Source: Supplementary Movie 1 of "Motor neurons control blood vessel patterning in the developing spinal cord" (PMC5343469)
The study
The authors ask how blood vessel growth is guided in the developing spinal cord, using mouse and chicken embryos and cultures that combine pieces of embryonic spinal cord with endothelial cells.

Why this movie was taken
It belongs to a co-culture assay on growth factor-reduced Matrigel. Human brain microvascular endothelial cells (HBMECs) were added as a suspension together with tissue explants microdissected from wild-type mouse spinal cord at embryonic day 11.5. Here the explant, the large dense mass, comes from the area just dorsal to the motor neuron columns, which the authors call the ingression site; a companion movie uses motor neuron explants. Single greyscale panel with no colour marker; it looks like transmitted light. 10x objective, one image every 10 min for 410 min in total. No clock or scale bar is visible in the frames supplied. The movie opens with a title card; blue arrows were added by the authors to point at places on the explant's edge.

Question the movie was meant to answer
How do the endothelial cells arrange themselves over time, and how do they relate to the explant?

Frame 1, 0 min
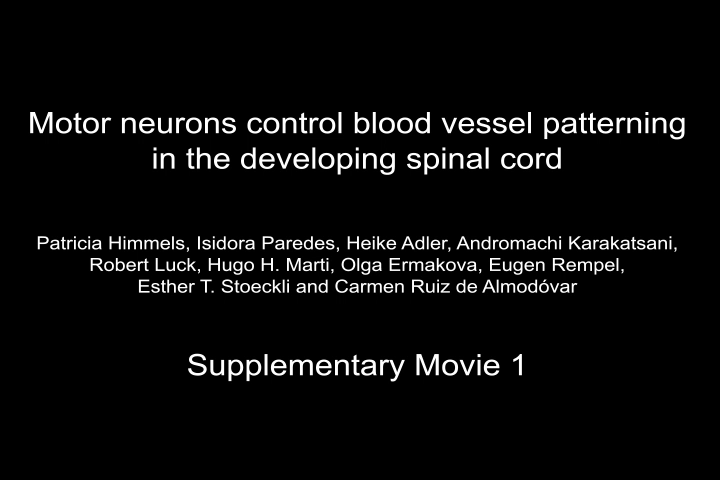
The system is a two-part culture: human brain microvascular endothelial cells and a piece of E11.5 mouse spinal cord, sharing a laminin-rich Matrigel surface. In the embryo, vessels sprout into the spinal cord from a plexus around it, and neural cells guide them with diffusible signals such as VEGF, balanced by inhibitors that bind it. The explant here comes from just dorsal to the motor neuron columns, where vessels normally enter, so its cells may release attractive or permissive cues.

From other work, endothelial cells seeded on Matrigel attach through integrins, spread, pull on the gel and one another, and within hours join into cords that form a network. They can do this without neural tissue, so cord formation alone would not show guidance. The test is whether cells extend toward the explant and whether cords contact its edge, or instead stop short. Even contact could partly reflect traction through the gel or simple adhesion, which is why the motor neuron explants make a useful comparison.

The state of the culture cannot be read yet: this frame is only the title card. It states the paper's conclusion about motor neurons, but shows no cells, so the starting arrangement must come from the first image.

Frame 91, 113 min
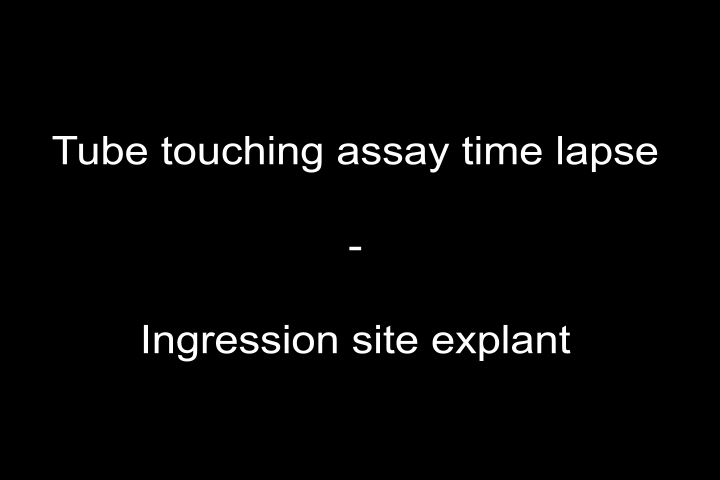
The cells and explant are still out of view, so nothing can be said about what the culture did over this interval. A second title card has replaced the first, and the 113 min label therefore counts card frames rather than time in culture; the cells' real elapsed time will be shorter than the labels suggest.

The card does name the readout, a "tube touching assay" with an ingression site explant. The measured behaviour is thus whether endothelial cords make contact with the neural tissue. Contact would fit an explant whose cells attract endothelium or at least allow it to settle there, while cords stopping short would suggest repulsion or too little attractant. "Tube" is the assay's usual term: transmitted light at this magnification probably cannot show whether a cord has a lumen.

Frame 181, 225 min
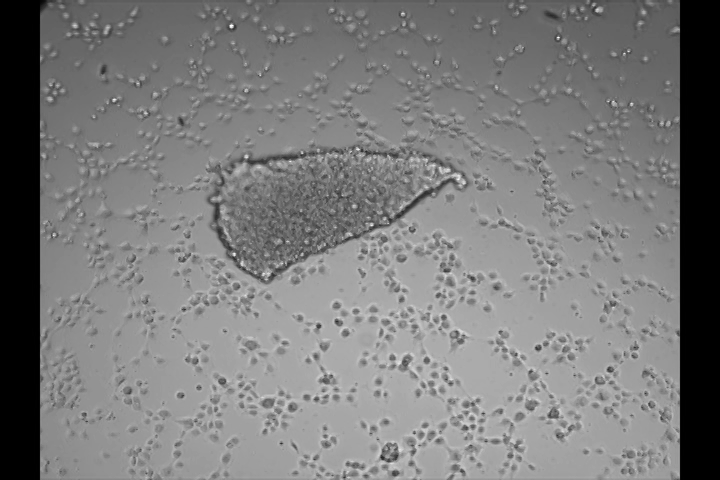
The endothelial cells are already early in network assembly. Many are still rounded, but others have spread into spindles and joined into short chains and small clusters, some linked by thin processes across bare gel. Loose, incomplete loops are taking shape both far from the explant and near it, so this step probably reflects the cells' own program: integrin adhesion to the Matrigel, actomyosin pulling and cell-cell contact, with no neural cue required.

The spinal cord explant is a compact, sharply bounded mass, with no obvious outgrowth of its own cells. Endothelial cells lie close to much of its border, including a short chain approaching one blunt corner and groups beside its lower edge, so there is no cell-free zone all around it to suggest strong repulsion. Attraction cannot be inferred either: the suspension may simply have settled there, and proximity is not firm contact. With only title cards before it, this image serves as the baseline for judging movement.

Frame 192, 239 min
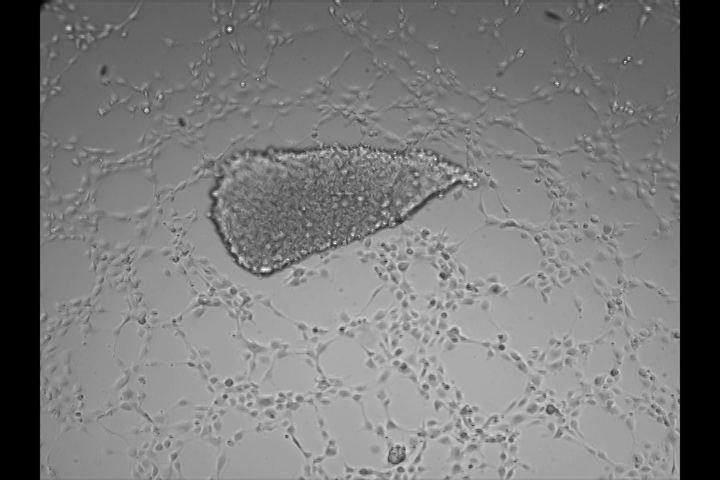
The endothelial cells have moved from loose chains to a connected network, mostly by changing shape and linking locally rather than by migrating far. Below the explant, rounded cells first put out processes, then become spindles and branched cells that bridge gaps, enclosing polygonal spaces by the end. Integrin-based spreading and actomyosin tension along the new links probably drive this. Cords assemble far from the neural tissue too, so the change still needs no explant cue.

At the explant, cells near its pointed tip extend thin processes up to or very near it, and cords run close to its upper border. Much of the lower edge still faces bare gel, so contact is local and attraction remains unproven. The explant is reshaping as well: its blunt lower corner rounds slightly, while its tip extends by roughly 4% of the explant's length toward the endothelial cells just beyond it. Remodelling by its own cells or pulling by those neighbours could each do this.

On timing: at one image per 10 min, these three steps represent about 30 min, so although the title cards inflate the starting time, the labels understate the intervals between images.

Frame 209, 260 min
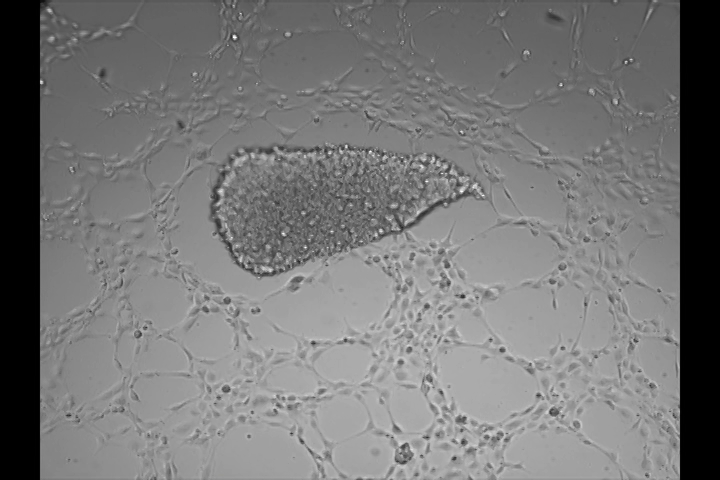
The endothelial cells are now consolidating the network: cords thicken and neighbouring loops become clearer and rounder as cells gather along shared tracks. In the crowded group below the explant, cells fill a small central gap and align at its margins, while surrounding spaces stay open. Actomyosin pulling on the gel and on neighbouring cells probably drives this compaction.

Above the explant, scattered cells condense into a broad arching band, leaving a clearer strip of bare gel beside the neural tissue. The strip beside the blunt end about doubles in width, almost entirely because the cells facing it draw back while the tissue edge stays put. A few thin processes still cross the upper strip, so the clearing could reflect tension drawing cells into cords as easily as repulsion.

Contact is strengthening elsewhere. The group below sends processes to the explant's lower edge, where a small notch deepens, and a cluster near the blunt corner stretches into a spindle along that edge. The pointed tip continues to extend and starts to bend toward the cells attached beside it. These links may therefore bear load, although explant remodelling could also reshape its edge, and attraction remains unproven.

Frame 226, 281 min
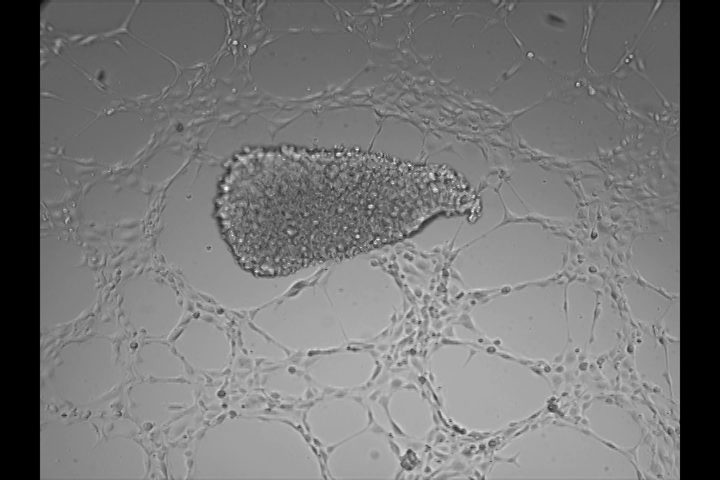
The endothelial cells are shifting from making links to tightening them. Crowds draw into narrower cords of aligned, elongated cells, and the spaces between gain smoother outlines, as expected if actomyosin tension is now shared along continuous strands.

Contact with the explant also increases. The arching band above thins into a more continuous cord, yet it sends two straight struts across the clear strip to the upper border, which weakens repulsion as the strip's explanation. Below, the spindle near the blunt corner stretches between the explant's edge and the neighbouring cord. Fine processes from that cell group and from the cord opposite extend into the same open loop and nearly meet.

The explant's pointed tip blunts and hooks downward, next to endothelial cells linking it to nearby cords; pulling by them or contraction of the neural tissue could explain this. The lower-edge notch, which I described as deepening, has smoothed away, so it was transient. The blunt end faces a strip of bare gel that is still widening, except near its upper corner, where a short process reaches or nearly reaches the tissue. Contact remains patchy and attraction unproven.

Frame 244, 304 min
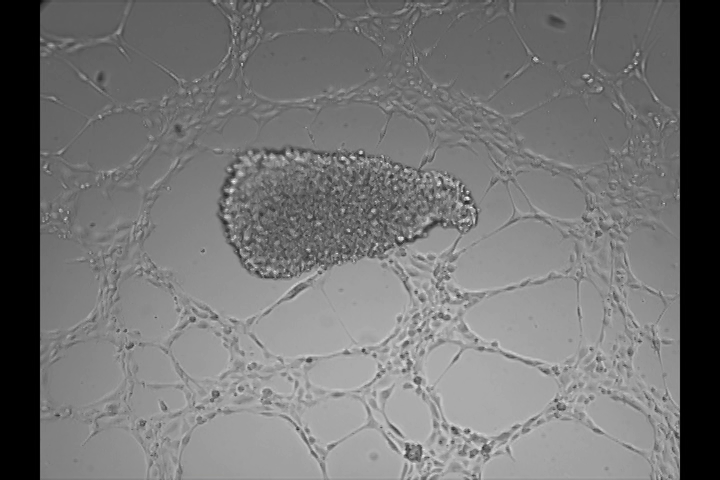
The endothelial cells are now selecting among their links to the explant, stabilising some and losing others while the network keeps tightening. In the open loop below, the two fine processes that nearly met have joined into one taut thread from the explant's edge to the opposite cord. The spindle beside it lengthens, so the edge is tied to the network at two nearby places. A spike from the cells under the tip also grows up to reach it, and a short process lies against the upper blunt corner. Such links probably persist where adhesion withstands actomyosin tension.

Above, the outcomes differ: the strut nearer the pointed tip stays anchored and broadens at its foot, while its neighbour has lost visible contact and ends short of the border. That could be retraction, or the explant pulling away.

The explant itself is compacting. Its hooked tip is absorbed into a rounded end and both ends draw slightly inward, including the blunt end facing mostly bare gel. This favours contraction by its own cells over endothelial pulling as the main cause of the tip's change. Contact is selective, but attraction remains unproven.

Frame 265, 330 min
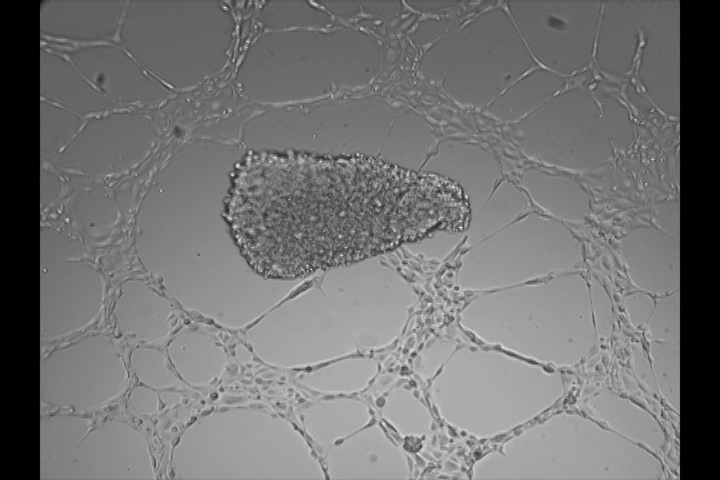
The explant's links to the network keep turning over, and the ones that last are the thick ones. The thread I described as joined across the open loop thins until its middle can no longer be seen, leaving fine stubs at the explant's edge and the opposite cord. It probably stretched and snapped, or retracted, though a very fine remnant could be missed. The neighbouring spindle stays attached and elongated, as does the broad strut near the tip.

The neural tissue keeps compacting: both ends move inward and the tip's hook flattens. The spike below the tip ends just short of it by the close, so the explant's own shrinkage may be breaking contacts. At the upper blunt corner, the process that lay against the tissue gives way to small refractile fragments and a gap, perhaps as a cell process or dying cell breaks up, but a neighbouring branch of the cord then extends back toward the corner. The strut that had ended short again reaches close to or onto the upper border.

Loss at these places was therefore not lasting avoidance. Continued probing fits a permissive edge, but attraction remains unproven.

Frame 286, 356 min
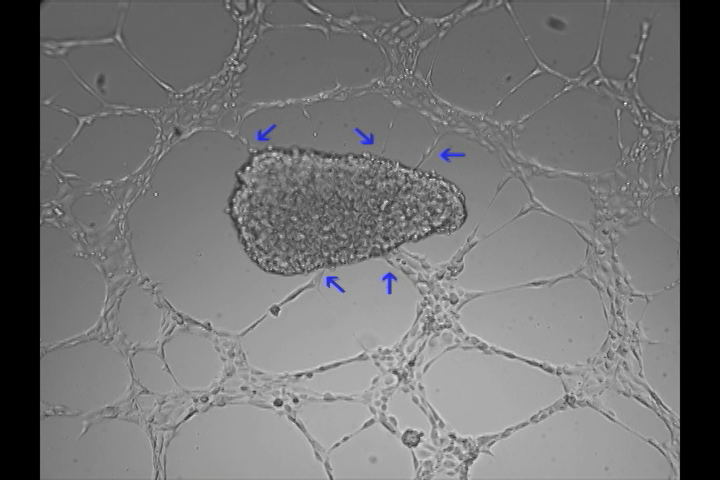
The endothelial cells now hold a small set of contacts with an explant that is still compacting, rather than adding many new ones. The tip's hook has rounded away and the blunt end has drawn in further, yet the broad strut above, the link from the blunt lower edge and the cell group under the tapering end keep their feet at the border. These attachments probably adjust to the shrinking tissue by renewing adhesions or stretching.

On the lower strand, the spindle has given way to a compact, rounded cell body that moves slowly away from the explant while the foot stays attached. It could be a cell travelling along the strand, or one rounding up to divide or die.

The authors' arrows also mark two fine processes above. The one at the blunt corner now reaches it, while the middle one wavers at or just short of the border. The cells nearest the tip are left farther behind. Lasting contact argues against strong repulsion, but adhesion alone could explain it.

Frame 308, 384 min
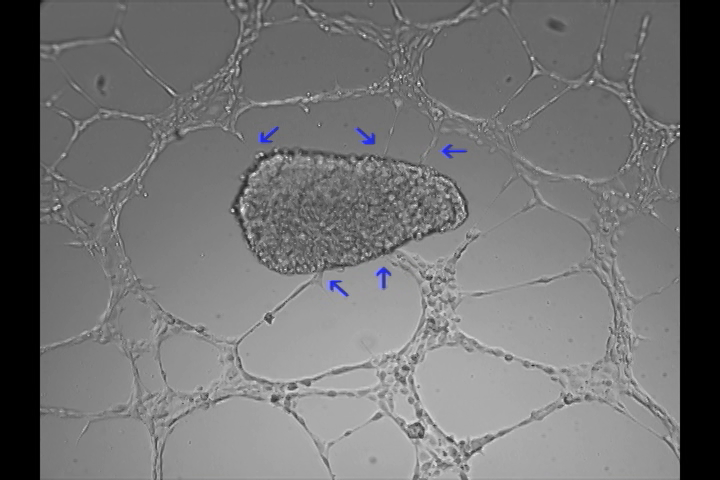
The endothelial network is still being remodelled by tension, and its contacts with the explant are diverging further. At the upper blunt corner, the process that had reached the neural tissue retracts toward its cord while the tissue draws inward, opening a gap. The authors' arrow therefore marks a transient contact. The middle process instead becomes a clearer, straighter thread reaching or almost reaching the border, and the broad strut narrows but stays.

On the lower strand, the foot holds while the rounded body still shifts away, but it covers less than half its previous distance. The strand's outer anchor now moves about as far, so the body could be carried by the withdrawing network as easily as travelling along it. It has neither divided nor fragmented in about 90 min of real time, so its fate remains open.

Cells lining the loop below gather into a smoother, continuous cord, as expected if actomyosin tension is shared along it. Near the tip, one of two strands fades to a stub, probably by breaking or retracting. The tip itself barely moves, so compaction is now mainly at the blunt end. Contact persists but is selective, still without proof of attraction.

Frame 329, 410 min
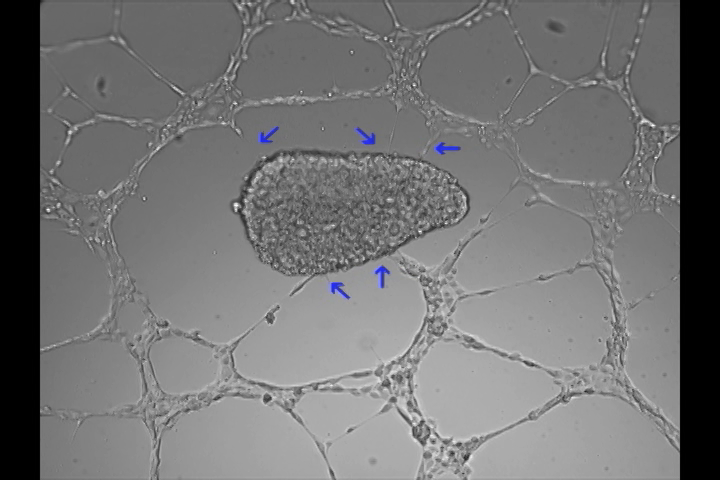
The endothelial network is still pulling on its contacts with the explant, and one of the most durable now fails. The lower strand thins beside the rounded cell body and parts there late in the interval, and the two ends then draw apart, as expected of a strand under tension. Its foot remains on the neural tissue as a tapered spindle, while the body stays on the network side. The weak point was therefore probably a cell-cell junction or thin process, not adhesion to the explant. The body itself hardly moved.

Other contacts hold. Above, the middle thread and the strut both still reach the upper border, the strut ending in a small foot, and the cell group under the tapering end narrows but keeps its attachment. Near the tip, the uppermost cell of that group sends a process outward that meets the stub hanging from the outer cord and restores a link bypassing the explant. The cell anchoring the neighbouring strand then rounds back to its cord, leaving only a faint thread.

The explant is now changing shape little, so network tension probably broke the lower strand. The surviving contacts fit a permissive, adhesive edge; only comparison with motor neuron explants could show specificity.

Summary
Human brain endothelial cells built a network on Matrigel and remodelled it under tension around a compacting piece of mouse spinal cord. Label times are not culture times: title cards come first, and the 36 images that follow span about 350 min at one per 10 min. At 225–239 min, rounded cells spread and linked into chains and polygonal loops, far from the explant as well as near it. By 281 min, cells had gathered into aligned cords, and struts and spindles reached the explant's edge. From 304 to 410 min, the network coarsened: small loops disappeared, and larger spaces were left between fewer, thicker cords. Integrin adhesion and actomyosin pulling probably drove this; on synthetic fibres, endothelial networks fail without actomyosin contractility (PMC6327038).

Contacts with the explant turned over. Fine threads formed and vanished, while a few strands lasted. The authors marked five contact sites; by 410 min one process had retracted and the lower strand had parted, but its foot, two upper links and a cell group below still reached the tissue. The explant's pointed tip first extended slightly, then was absorbed as the explant shortened by about 12%, mostly before 356 min.

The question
Partly answered. The endothelial cells change from dispersed cells and short chains (225 min) to a connected network (239–281 min), then to coarse, taut cords (356–410 min). Some cords touch the ingression-site explant, most clearly the upper strut (281–410 min), the lower strand (281 min until it parts just before 410) and the cell group beneath the tapering end. Contact is local and partly temporary, and the blunt end mostly faces bare gel. The explant edge therefore permits contact, without strong repulsion all around it. In the companion movie, a smaller motor neuron explant has three marked sites, and at least one of its threads breaks and is left as a floating remnant. That agrees with more contact here, but it is one explant of each kind. Attraction is not shown: networks also form far away, and there is no explant-free culture.

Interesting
1. The cell-poor space beside the blunt end widens about eightfold (239 to 410 min), about three-quarters by cord withdrawal and one-quarter by tissue shrinkage. Bare gel spreads similarly around the motor neuron explant, whose area hardly changes, so widening needs neither a shrinking explant nor ingression-site tissue. Network traction may explain it, though an inhibitory cue from both tissues is possible. The widening is clear; the cause is uncertain. Inert beads of similar size, fixed explants and myosin inhibition could separate these.

2. The explant rounds up, even at edges with few endothelial contacts. This suggests contraction or surface-tension-like behaviour of neural tissue, which could itself break links. I am fairly confident of the rounding, moderately of its cause. Culturing explants without endothelium, with or without blebbistatin, would test it.

3. When the lower strand parts (just before 410 min), its ends draw apart and its foot stays on the explant. Adhesion there may outlast a cell-cell junction or a thin process. This is one event, so confidence is low. Membrane and VE-cadherin reporters, many scored breaks and laser cutting to measure recoil would help.

